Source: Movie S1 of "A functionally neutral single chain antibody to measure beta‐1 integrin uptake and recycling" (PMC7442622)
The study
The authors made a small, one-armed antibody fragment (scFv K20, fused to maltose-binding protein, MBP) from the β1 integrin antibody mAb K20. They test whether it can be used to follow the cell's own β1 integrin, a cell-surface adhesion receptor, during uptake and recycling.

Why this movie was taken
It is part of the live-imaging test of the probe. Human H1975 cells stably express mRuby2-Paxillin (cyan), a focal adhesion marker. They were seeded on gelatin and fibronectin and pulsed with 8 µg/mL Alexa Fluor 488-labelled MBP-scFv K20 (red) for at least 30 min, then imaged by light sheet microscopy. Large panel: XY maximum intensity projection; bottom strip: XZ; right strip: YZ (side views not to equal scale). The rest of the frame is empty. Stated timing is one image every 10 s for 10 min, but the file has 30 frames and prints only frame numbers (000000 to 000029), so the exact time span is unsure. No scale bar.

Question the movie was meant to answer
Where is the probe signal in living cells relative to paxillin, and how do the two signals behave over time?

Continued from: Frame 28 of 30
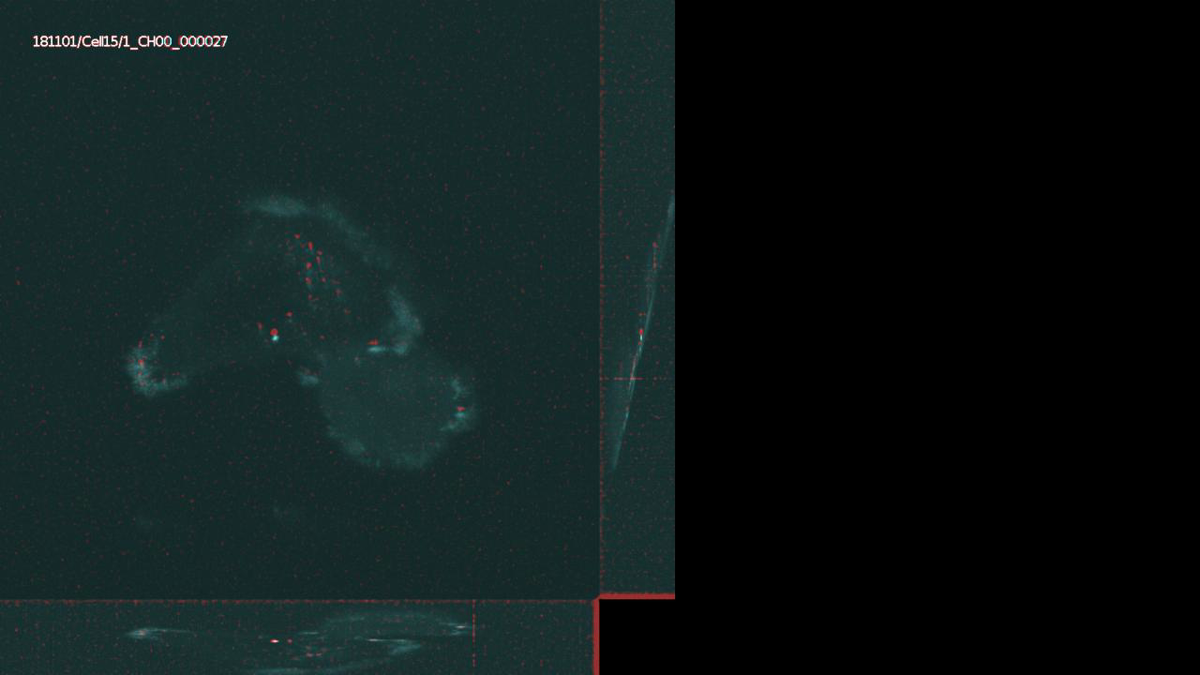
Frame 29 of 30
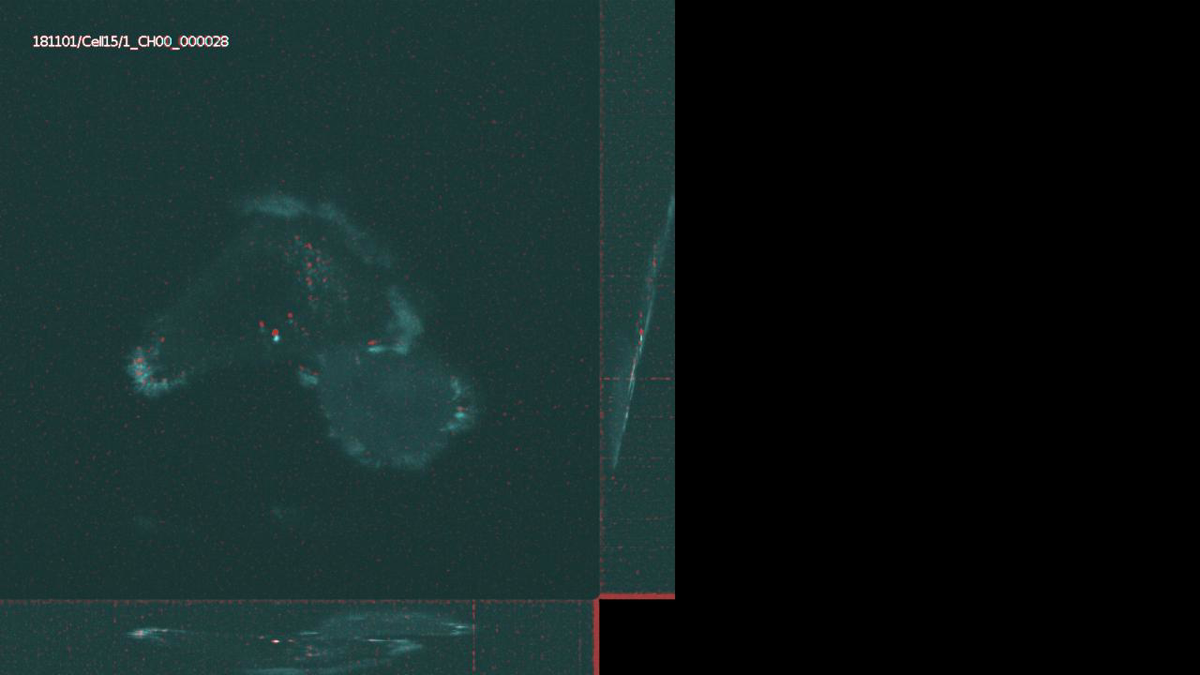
The adhesions hold while the β1 integrin signal on them fluctuates. At the rounder cell's outer edge, the probe spot that had just returned falls by half, yet its paxillin streak persists and looks sharper. The signal is thus not rising steadily; β1 clustering and dispersing within the adhesion or a change in focus would fit, whereas a single passing carrier fits poorly with a spot that keeps coming back to the same place. The paxillin gain there is hard to credit as recruitment, because background in that channel rises too. The probe streak between the cells changes little.

The larger cell's rear patch draws in little, if at all, a step no bigger than the variation between images. Probe spots again regroup over its paxillin streaks, with none seen travelling inward. The endosome-like puncta become fainter and more closely spaced but stay in their zone, while the bright punctum beside the nucleus barely moves. The internalised pool thus keeps its place even as individual carriers change, and no exchange between it and the adhesions can be traced.

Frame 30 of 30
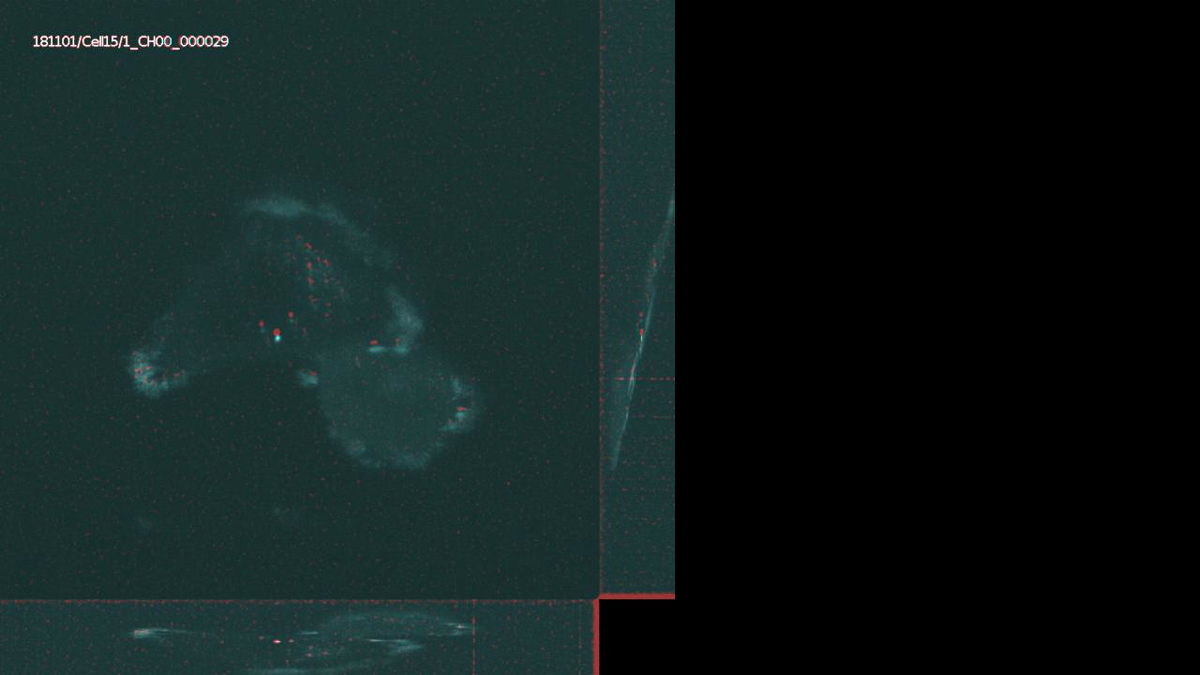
The remaining adhesions end the movie still in place, and β1 integrin signal is on several of them. At the rounder cell's outer edge, the probe spot strengthens again at the same position beside its paxillin streak, while that streak and the paxillin-channel background dim. Repeated loss and return at one anchor suggests β1 staying there with fluctuating detection or clustering. Where the cells meet, a faint probe spot appears, for now in a single image, at a second paxillin streak that has become clearer beside the persisting adhesion over recent images.

The larger cell's rear edge barely draws in, and probe spots regroup over its paxillin patch with none seen moving inward. The endosome-like puncta are no brighter but still form loose rows within their zone.

Overall, the movie shows a mobile, probably endosomal β1 pool beside the nucleus and a smaller signal at paxillin adhesions, which rises and falls at individual contacts while the rear retracts and some adhesions dissolve. Uptake and recycling between them are plausible but untraced here.

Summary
In H1975 cells, β1 integrins grip fibronectin from outside while paxillin gathers on their tails in adhesions. From the start, most probe-tagged β1 sits in intracellular puncta, probably endosomes, crowded between the larger cell's nucleus and its broad margin. Less lies at adhesions. The crowded puncta rearrange within their zone; those above a fixed brightness fall from about 48 to 5, probably largely through bleaching, and a cluster inside the rounder cell fades in place by about frame 13.

The larger cell retracts its tapered rear from about frame 6, fairly steadily to frame 21 and then slowly, by about a sixth of its tip-to-front length. Its paxillin patch compacts into a crescent, and the lower adhesion row shortens, fastest in frames 19–23. The broad front ruffles but gains no clear ground. Curved adhesions between the cells disappear by frame 19, leaving one main streak that slides slowly inward under the larger cell. The rounder cell stays anchored, though its ring thins unevenly.

Thirty frames at 10 s would span about 5 min. The stated 10 min would mean about 20 s per frame, so frame numbers are safer.

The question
The movie answers partly. Most probe lies apart from paxillin adhesions, in puncta within the cell bodies, as frame 1 and its side views show. A minority lies on adhesions at the rear (frames 13–22), between the cells (frames 4–30) and at the rounder cell's edge (frames 1–22 and 28–30). The channels are misaligned by one small, constant step across the field; allowing for it, the probe on adhesions is two to four times what chance would give. Over time, the puncta shuffle within their zone, whereas probe at single adhesions rises, flickers or disappears as paxillin structures remodel. No carrier could be traced between the two, so uptake and recycling are not shown, and dimming prevents measuring changes in total amount.

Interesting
First, the larger cell withdraws its rear without advancing its front. Contraction may exceed protrusion, or the rear may simply be relaxing. The retraction is clear; its cause is a guess. Longer imaging with myosin II inhibition and a traction sensor would test it.

Second, probe builds up at one adhesion near the end of the lower row (frames 9–19) while probe elsewhere fades, then is lost as that adhesion dissolves (frames 20–27). β1 may concentrate in a contact under rising load before release, or carriers may gather there. The rise and loss are measured; the mechanism is a guess. Bead-registered TIRF with a tension sensor and an acid wash or quencher to separate surface from internal probe would help.

Third, the largest isolated punctum coincides, once the channels are aligned, with a bright paxillin-channel signal that fades by only about a fifth while the outer adhesions of the rounder cell lose about 70%. It could be a lysosome-like compartment holding mRuby2 or autofluorescent material, or paxillin sorted through late endosomes to autophagosomes, as reported in breast cancer cells [PMC5458201]. The pairing is convincing, its identity is not. LAMP1, LC3 and Rab7 markers and unlabelled cells would distinguish these.

